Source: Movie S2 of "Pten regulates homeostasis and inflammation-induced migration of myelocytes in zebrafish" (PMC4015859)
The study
The authors use zebrafish embryos lacking both pten genes (ptena and ptenb) to ask what pten signalling does in blood development, in particular in myeloid cells and their response to inflammation.

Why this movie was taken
It belongs to a tail-injury test. The tail was cut near the caudal circulatory system at 84 hours post-fertilization (hpf), and the live embryo was filmed from about 88 hpf, 4 hours after the cut. This is a pten-/- embryo carrying lyz:EGFP, which labels myeloid cells green; the grey image shows the body. A companion movie shows a lyz:EGFP control. Single panel; the wound is toward the right side. The printed clock runs from 0 to 30 min; the frame interval is not stated. The file has many repeated frames (about 115 distinct of 990). Scale bar 100 µm.

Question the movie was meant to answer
How do EGFP-positive myeloid cells in a pten-/- embryo behave after a tail wound, and does their position relative to the wound change during half an hour?

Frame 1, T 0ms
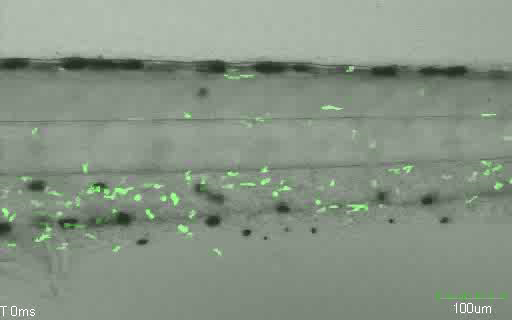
The system is the innate immune response of a zebrafish tail. In the caudal hematopoietic tissue, the niche around the caudal vessels beneath the notochord, blood progenitors produce myeloid cells at this age. The lyz promoter drives EGFP mainly in neutrophils and in some macrophages. From other work, a wound releases hydrogen peroxide, chemokines and lipid signals; neutrophils read these through receptors that activate PI3K, and PIP3 at the leading edge helps organize actin for crawling. Pten removes PIP3, so its loss could alter how many myeloid cells form, how well they polarize, or how long they stay at a wound. The movie probes their behaviour from about 4 hours after the cut.

At this moment the labelled cells are abundant and mostly still in the ventral hematopoietic tissue, densest on the side away from the wound and sparser toward it. A few lie along the notochord or in dorsal tissue, so some are probably already outside the niche. Round and elongated cells are mixed; elongation suggests crawling or confinement in vessels, though fast movement during scanning could also stretch them. No cut edge is visible, so accumulation at the wound itself cannot be judged, and one frame gives no direction of travel.

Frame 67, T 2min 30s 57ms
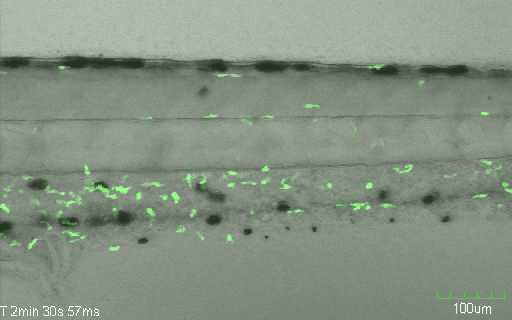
Over these two and a half minutes a minority of lyz:EGFP cells crawl, while most stay in or near the hematopoietic tissue, and the movers do not share a direction. Near the dorsal edge, one cell goes from compact to elongated as it advances about 35-40 µm toward the wound. An elongated cell in the dorsal trunk instead travels about 30 µm away from it, as does a cell along the ventral vessel region. A cell at the ventral margin moves back toward the body and slightly woundward.

These speeds, roughly 10-15 µm/min, fit active amoeboid migration, so at least some pten-/- cells can still polarize and move. Opposite headings argue against whole-tail drift, and suggest local guidance or patrolling rather than one dominant wound cue, though the interval is short. Many rounded niche cells barely move, perhaps because they are immature or retained there. Several elongated cells keep their form for minutes, making the scanning-stretch explanation offered earlier unlikely for them.

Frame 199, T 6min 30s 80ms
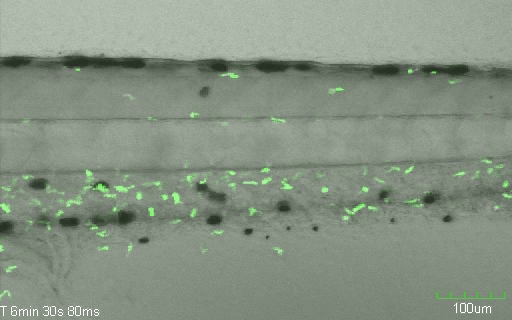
The pten-/- myeloid cells split into a motile minority and a larger settled population, with no collective shift toward the wound in these four minutes. A lyz:EGFP cell along the dorsal edge advances woundward about 65-70 µm by 6 min, stretching until mainly its two ends show beside pigment cells, unless two cells overlap there. At the ventral margin another leaves the hematopoietic region and crawls about 50 µm into the fin fold, away from the wound. On the dorsal border of the notochord, a cell creeps 12 µm woundward, then turns at 3 min 30 s and goes some 35 µm the other way. The trunk cell that was travelling away from the wound fades near this border by about 5 min, while a different cell comes into view closer to the dorsal edge.

The movers average roughly 12-19 µm/min, so absence of Pten abolishes neither sustained polarity nor the ability to reverse it. In other work SHIP1 also removes PIP3 in leukocytes, and Pten-deficient neutrophils have only a minor directionality defect (PMC8089392); such phosphatases probably confine the signal here too. The tissue planes may guide cells as much as wound signals do. Many rounded niche cells stay in place, supporting retention or immaturity. Other cells appear or fade, probably by changing depth, so counts cannot show recruitment.

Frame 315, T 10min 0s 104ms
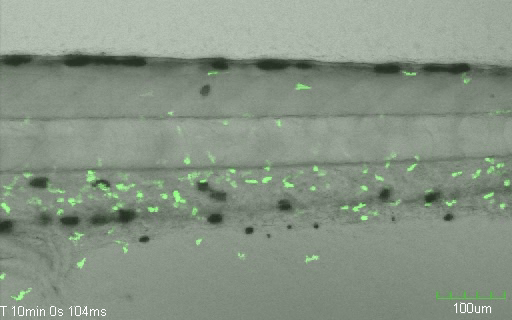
Motile pten-/- myeloid cells still crawl fast, but their headings vary. The lyz:EGFP cell that came into view in the dorsal trunk at about 5 min travels some 50 µm away from the wound at 15 µm/min, slowing after 9 min. A fin-fold cell covers a similar distance toward it, and another in the ventral hematopoietic tissue skirts a pigment cell woundward. The notochord-border cell that had turned keeps its new course away from the wound for roughly 30 µm more, dimming as it goes. The long dorsal-edge cell loses its woundward end by 7 min, and the remaining body then stays within about 10 µm; it may have withdrawn its front, or the front may have left focus or been a second cell.

A lasting turn means a cell can dismantle one front and build another without Pten, so other controls on PIP3 and actin probably suffice. In other zebrafish work, neutrophils leaving a wound disperse more like random walkers than like cells driven away (PMC3413999), but these tracks do not show whether the retreating cells ever reached the cut. Two fin-fold cells meet and separate, either passing or repelling each other. Most niche cells stay settled, with no net woundward shift.

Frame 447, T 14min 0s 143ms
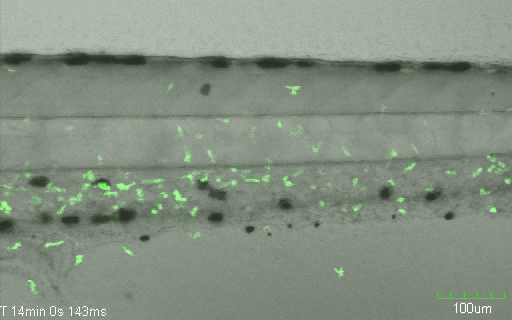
Several motile pten-/- cells change pace rather than simply persist, and they still share no woundward heading. A lyz:EGFP cell in the fin fold runs about 40 µm toward the wound in two and a half minutes, near 16 µm/min, then stalls with several short protrusions. The dorsal-trunk cell that had been travelling away slows to about 3-4 µm/min and branches as it loses its elongated form. Such run-and-pause behaviour probably reflects one dominant actin front giving way to competing fronts. Excess PIP3 without Pten could favour this, but normal neutrophils also pause, so only the control can tell.

Elsewhere in the fin fold, one cell crawls about 50 µm, mostly woundward, while closing on the ventral margin, and another moves about 30 µm away from the wound. Along the ventral vessel wall, a short chain of labelled cells thins from four or five bodies to about two as some round up and leave view, either released into flow or shifted in depth. Most other niche cells stay put. Cells brighten over the notochord as dorsal-edge cells dim, probably a shift in focus rather than recruitment.

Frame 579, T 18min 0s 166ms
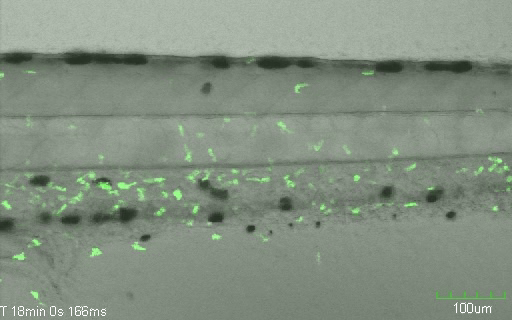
Motile pten-/- myeloid cells keep switching between running, stalling and reversing, so more cells move woundward in this interval without the population doing so. A lyz:EGFP cell at the ventral margin crawls about 30 µm toward the wound, and a fin-fold cell about 25 µm. Their neighbour also advances roughly 25 µm, then turns back toward the body. The runner that had stalled with several protrusions retreats nearly 40 µm, dimming as it probably leaves focus.

Reversal in several cells supports the idea that they rebuild fronts readily without Pten, and suggests any wound gradient here is weak or overridden by local cues. The branched dorsal-trunk cell creeps only about 10 µm woundward, as expected if competing fronts cancel each other's traction.

Two fin-fold cells meet near 16 min and part, again either passing or rebounding; contact could be one such local cue. Most niche cells remain settled.

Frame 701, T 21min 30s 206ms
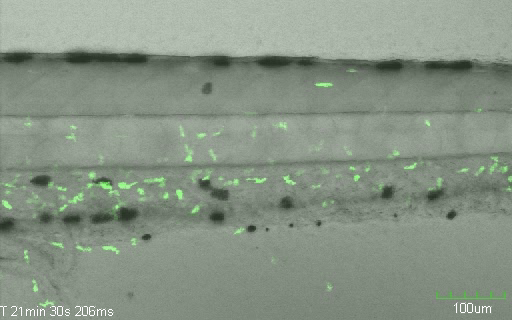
Several motile pten-/- cells now repolarize toward the wound, although the population still does not move as a whole. The branched lyz:EGFP cell in the dorsal trunk resolves into a single spindle and travels about 35 µm woundward, first slowly, then near 12 µm/min. This is opposite to its original course, and supports the idea that competing fronts had stalled it: once one front wins, traction aligns. PIP3 can therefore probably still be confined or bypassed without Pten.

Along the ventral fin fold, three cells also advance roughly 20-35 µm woundward, one after meeting a neighbour that then turns aside. Yet a dorsal-edge cell backs off about 25 µm, and two faint cells crawl 35-45 µm mainly outward into the fin. A woundward bias among movers is possible, but brief and drawn from few cells.

Most niche and notochord-level cells hold position. Rounded cells appear briefly at the ventral margin, so depth changes or exit from the niche remain indistinguishable.

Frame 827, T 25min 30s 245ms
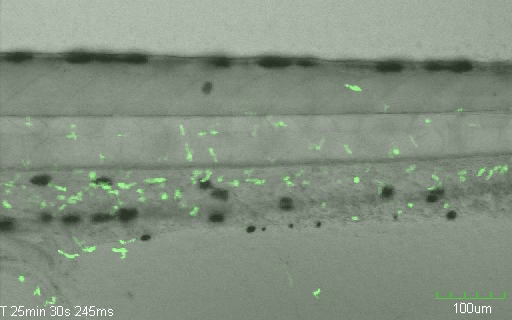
Individual pten-/- cells can hold one course for minutes, yet neighbours choose different ones, which weakens the woundward bias I raised. The reoriented lyz:EGFP cell in the dorsal trunk advances about 45 µm more toward the wound, near 20 µm/min for the first minute, then at 4-5 µm/min while shorter and kinked, before speeding up again. Along the dorsal notochord border, another cell retreats about 26 µm, but in bursts: it creeps at a few µm/min, dims as it stretches, then at 24 min 30 s is compact again some 16 µm farther back. That fits a cycle of extending a front and pulling the rear up to it.

In the fin fold, two cells creep 13-20 µm woundward, one reaching a slower neighbour. Another crawls about 30 µm outward and rounds up, and a more distal one backs away nearly 20 µm. Even on the wound side of the field, local guidance therefore probably outweighs any shared gradient.

In the ventral vessel region, rounded cells appear, vanish and reappear between frames. Circulation or depth change could explain this, but it is not lasting recruitment. Most niche cells stay put.

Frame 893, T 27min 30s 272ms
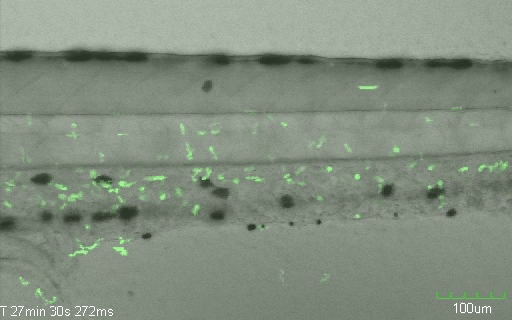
Motile pten-/- myeloid cells still polarize persistently, but along separate routes. The lyz:EGFP cell in the dorsal trunk, kinked earlier, straightens into a spindle along the body axis and runs about 20 µm woundward at about 10 µm/min. That fits one actin front winning again, perhaps guided by muscle fibres.

Nearer the wound, labelled signal at notochord level shifts about 20-25 µm ventrally within a minute, brightens at a spot that already held a cell at 25 min, then nearly vanishes at the niche border. One cell probably shuttles to and fro there; two cells at different depths would look alike, so this does not show a return to the vessels. In the distal fin fold, a cell moves about 25 µm, mostly back toward the body and slightly woundward, dimming as it goes.

Near the ventral margin, one cell creeps about 13 µm woundward and joins its neighbour end to end. Neither visibly recoils, so contact does not always cause repulsion, unless they overlap at different depths. Rounded cells in the ventral vessel region still appear and vanish within half a minute, while most niche cells stay put: no net recruitment here.

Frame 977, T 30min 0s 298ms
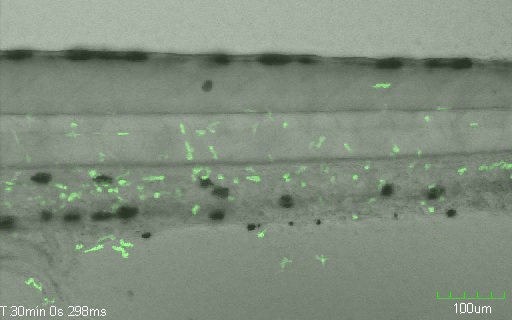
By the end of the half hour, pten-/- myeloid cells are still polarizing, steering and disengaging from one another, but without a shared woundward course. The lyz:EGFP spindle in the dorsal trunk gains another 20 µm or so toward the wound, fastest in the first half minute, while the cell along the dorsal notochord border retreats about as far, nearly all of it between 28 and 29 min at about 16 µm/min. Bursts in opposite directions again suggest intact motility under local guidance.

In the distal fin fold, two cells crawl roughly 20-27 µm back toward the body and branch. The pair that had joined end to end near the ventral margin comes apart, so that contact was transient. At the ventral notochord border, a cell brightens near where one had almost vanished, favouring depth change over return to the vessels.

Most niche cells stay settled, and the wound-side cluster holds its place. Pten loss thus permits migration here; whether it alters recruitment or retention needs the control.

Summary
In the zebrafish tail, lyz:EGFP myeloid cells settle in the caudal hematopoietic tissue, and some crawl out through trunk and fin. In other work, wound signals activate PI3K; PIP3 promotes actin assembly at the front, and Pten removes it.

At 0 min, about 4 hours after the cut, most pten-/- cells lay in the niche, densest away from the wound. From 0 to 10 min a minority crawled at about 10-19 µm/min on opposing courses, and one on the notochord border reversed at 3 min 30 s. From 10 to 18 min runs gave way to stalls and branched shapes, then more reversals. A dorsal-trunk cell that came into view at about 5 min first travelled away from the wound, repolarized by 18 min and went about 120 µm woundward by 30 min. Others still retreated or wandered in the fin fold. Over each few minutes about two thirds or more of niche cells held position, though only about half were still near their starting places at 10 min. Sustained, reversible polarity without Pten suggests that other controls, probably other PIP3 phosphatases, suffice for crawling.

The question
Partly answered. EGFP-positive pten-/- cells are numerous and actively motile, and individual cells change position relative to the wound, but the population shows no net woundward shift. The dorsal-trunk cell at 6 min 30 s, 18 min, 25 min 30 s and 30 min shows both headings. Between 0 and 30 min niche signal falls by more than half, yet its spread along the tail changes little, while signal at notochord level rises; focus change and bleaching probably explain much of this, so counts cannot measure recruitment. The companion control, one embryo, shows about 13-24 labelled bodies at a time against 60-80 here. Its cells also crawl, pause and take mixed headings, one trunk cell at about 17 µm/min, so greater number, not altered crawling, is the clear difference. The average position of the few control cells moves woundward, partly because cells far from the wound drop out of view. The cut edge is out of view and the first 4 hours are missing, so earlier recruitment cannot be judged.

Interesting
1. About two thirds of the cells at notochord level visible by 18 min keep their place until 30 min, several with oblique or upright shapes. They could be tissue-resident macrophages or cells held along muscle boundaries or vessels. Their stability is fairly certain; their identity is not. Cross with mpeg1 and vessel reporters and take z-stacks.

2. The dorsal-trunk cell branches and slows before reversing its course, then runs as a spindle. Competing fronts, perhaps from poorly confined PIP3, could cause the pause. I am confident of the sequence, not the mechanism. Image a PIP3 sensor and actin in mutant and control cells, and try PI3K inhibition.

3. Motile fin-fold cells gather near the ventral margin, far from the wound, where they touch and part (18-30 min). They may follow a local cue or signal to each other. The gathering is moderately certain; its cause is a guess. Compare uncut mutants and controls, track cells in three dimensions, and block candidate signals such as leukotriene B4.

